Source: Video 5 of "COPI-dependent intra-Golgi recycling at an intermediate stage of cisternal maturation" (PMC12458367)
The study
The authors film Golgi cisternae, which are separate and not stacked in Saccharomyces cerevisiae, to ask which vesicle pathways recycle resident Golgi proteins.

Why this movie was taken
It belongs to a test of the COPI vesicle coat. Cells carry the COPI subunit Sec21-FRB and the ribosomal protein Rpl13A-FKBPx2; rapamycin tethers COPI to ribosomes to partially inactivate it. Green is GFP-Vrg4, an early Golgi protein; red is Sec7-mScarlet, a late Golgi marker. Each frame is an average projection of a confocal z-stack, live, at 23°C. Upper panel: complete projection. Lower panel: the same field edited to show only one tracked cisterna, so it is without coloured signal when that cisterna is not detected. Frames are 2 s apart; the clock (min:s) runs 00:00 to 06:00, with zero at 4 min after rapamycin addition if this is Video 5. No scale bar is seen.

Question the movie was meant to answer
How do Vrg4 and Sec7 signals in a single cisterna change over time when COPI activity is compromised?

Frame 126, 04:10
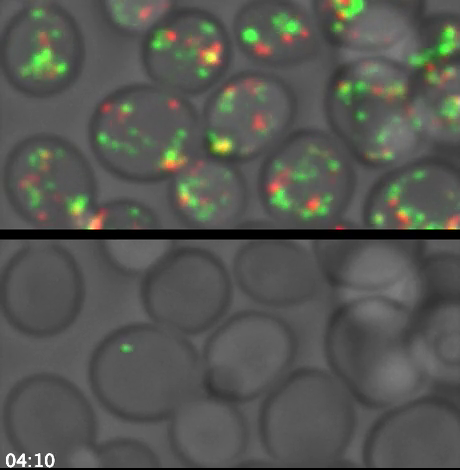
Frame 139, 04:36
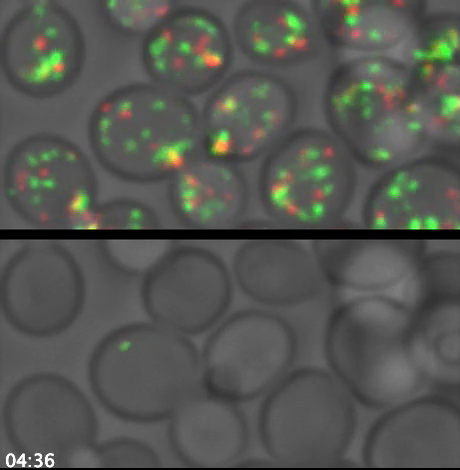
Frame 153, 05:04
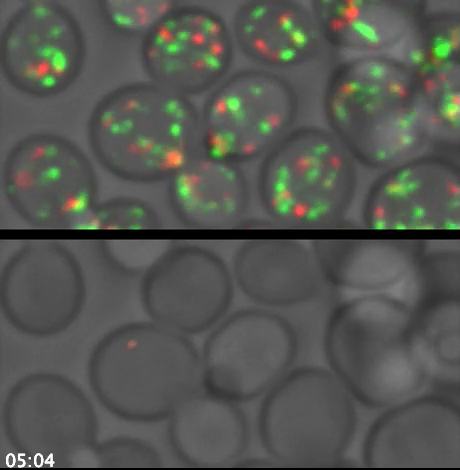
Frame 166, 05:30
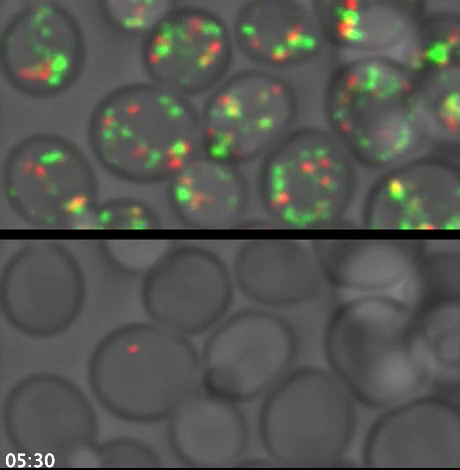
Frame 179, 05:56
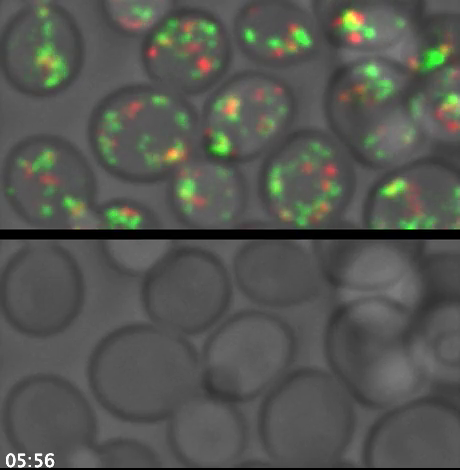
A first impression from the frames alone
Vrg4 leaves in two phases: a fast main loss and a weak tail inside an already Sec7-dominated cisterna. Most Vrg4 goes within about 18 s of the switch, but the isolated spot, mainly Sec7 at 04:58-05:04, shows mixed signal again at 05:08 and a last trace at 05:18. Inference: residual COPI may remove most Vrg4, leaving a remainder that a later route, such as clathrin-adaptor recycling at the trans-Golgi network, retrieves; or some Vrg4 is briefly delivered back. This is where a second recycling pathway would show itself when COPI is weak. Noise and neighbour bleed-through are serious alternatives.

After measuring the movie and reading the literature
Faint leftover Golgi protein before a maturing cisterna clears
In one yeast Golgi compartment with a weakened COPI coat, a faint remnant of an early Golgi protein stays about 20 seconds after the compartment has turned mostly "late", but the paper already plots this trace and what removes the remnant is untested.

What could not be tested comes first. Only one Vrg4 cisterna was tracked under rapamycin, no unprojected stacks are available, and no coat or adaptor was imaged or removed. The cause of the tail is therefore untested, and nothing here extends beyond that one cisterna.

A Golgi cisterna normally returns Vrg4, an early resident protein, to younger cisternae as it gains the late marker Sec7. COPI vesicles are thought to do this, and here COPI was partly disabled. The first reader saw a fast Vrg4 loss and then a weak remainder.

The remainder is seen. Vrg4 falls from near plateau at 04:40 to a quarter at 04:58, then averages 0.15-0.20 of plateau until 05:18 while Sec7 dominates. Green exceeds the late background in 7 of 11 tail frames and 0 of 7 later ones. Later frames with equally strong Sec7 lack green, so this is not bleed-through.

The return at 05:08 is not established: one bright frame, and no significant rise (p=0.46).

Whether the loss has two phases depends on assumptions. At the measured noise floor, a main loss plus a 17% shelf fits better than single-phase loss, with or without a detection cut-off, and slightly better even when frames after 160 are dropped. This goes against my preferred reading. A double exponential fits worse than a single phase, a larger noise floor removes the preference, and the shelf was chosen after seeing the trace. Green of similar strength surrounds the spot in the unedited panel, so neighbours or hand-editing could contribute.

In the one control movie, 0 of 6 final frames carry Vrg4, but Sec7 is so weak there that the comparison is poor. The published control trace does show a short low tail.

The paper already plots this cisterna with the same low spikes over high Sec7, reports residence rising from 94 to 140 s, and suggests that stray Vrg4 may be salvaged in an intermediate pathway. That pathway also needs COPI. With normal COPI, Vrg4 is not co-captured with Kex2 and not tethered by Imh1 or GARP, which argues against a clathrin-adaptor route without excluding it when COPI is weak. Stronger COPI inactivation was known to leave Vrg4 together with Sec7.

I infer an ordinary slowed and noisy Vrg4 departure with prolonged Sec7 overlap. A distinct late step remains possible at about one in ten. What is left as new is only the shape of one trace.

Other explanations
1. Neighbouring green or hand-editing makes or shapes the tail (about 20%). For: unedited green persists in frames 161-162 where edited is near zero; green and red centroids differ by 1-6 px in tail frames. Against: 7 of 11 frames carry green; authors edited slices in 3D; motion between slices also gives offsets. Needs unprojected stacks, which are not available. 
2. A second route salvages residual Vrg4 (about 17% in total). For: shelf fit; the paper suggests Vrg4 that misses its early route may be salvaged in the intermediate route; a follow-up sees very weak Vrg4 tethering by Sgm1. Against: the intermediate route is itself COPI-dependent (Tmn1 89 to 134 s), so it too should be slowed. 
2a. AP-1/Ent5 clathrin route, the reader's suggestion (about 4% of that). Against: Vrg4 is not co-captured with Kex2 nor tethered by Imh1 or GARP. Those used normal COPI, so leakage under weak COPI is untested. 
3. Brief redelivery of Vrg4 at 05:08 (about 3%). For: one frame at 0.38. Against: p=0.46 for the pooled change. 
4. Sec7 bleed-through: excluded.

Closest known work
PMC12458367 (source, opened, passages): same trace plotted, longer residence, Vrg4 salvage suggested. Left as new: only the description of a shelf in one trace. 
PMC4758959 (Papanikou 2015, opened, passages), nearest other paper: stronger COPI anchoring gives hybrid structures with persistent GFP-Vrg4 and Sec7 that leaves and returns; same marker proteins and anchor-away method. Differs: near-complete inactivation, Vrg4 stays rather than leaving with a tail. 
PMC13228508 (2026 follow-up, opened, passages): very weak Sgm1 tethering of Vrg4, read as occasional salvage in the COPI-dependent intermediate pathway; none by Imh1 or GARP. Differs: normal COPI, tether assay, no tail kinetics. 
PMC5047698 (J Cell Sci 2016, opened, passages): COPI loss slows or blocks marker turnover, with cis and trans markers overlapping longer. Differs: ts mutants and degrons, other markers. 
Casler 2022 (clathrin adaptors): searched by title, not returned, not opened.

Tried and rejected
Population test: fraction of Sec7 peaks with green above 0.2 of red was 0.44 in Video 5 and 0.45 in Video 4, both below their time-shifted nulls (0.53, 0.49). Video 5 rises from 0.40 in the first two minutes to 0.52 in the last two, where it equals its null. No positive control and dominated by chance overlap, so not counted, but it gives no support for more Vrg4 in late cisternae. 
Biexponential loss: rejected. Bleed-through: rejected. 
Withdrawn from my first version: that the shelf's support comes only from its sharp end. The fit to frames up to 160 still slightly prefers it. Also corrected: 4 of 29, not five, plateau jumps match the 05:08 jump. 
Not possible: unprojected stacks, other tracked rapamycin cisternae, adaptor mutants.

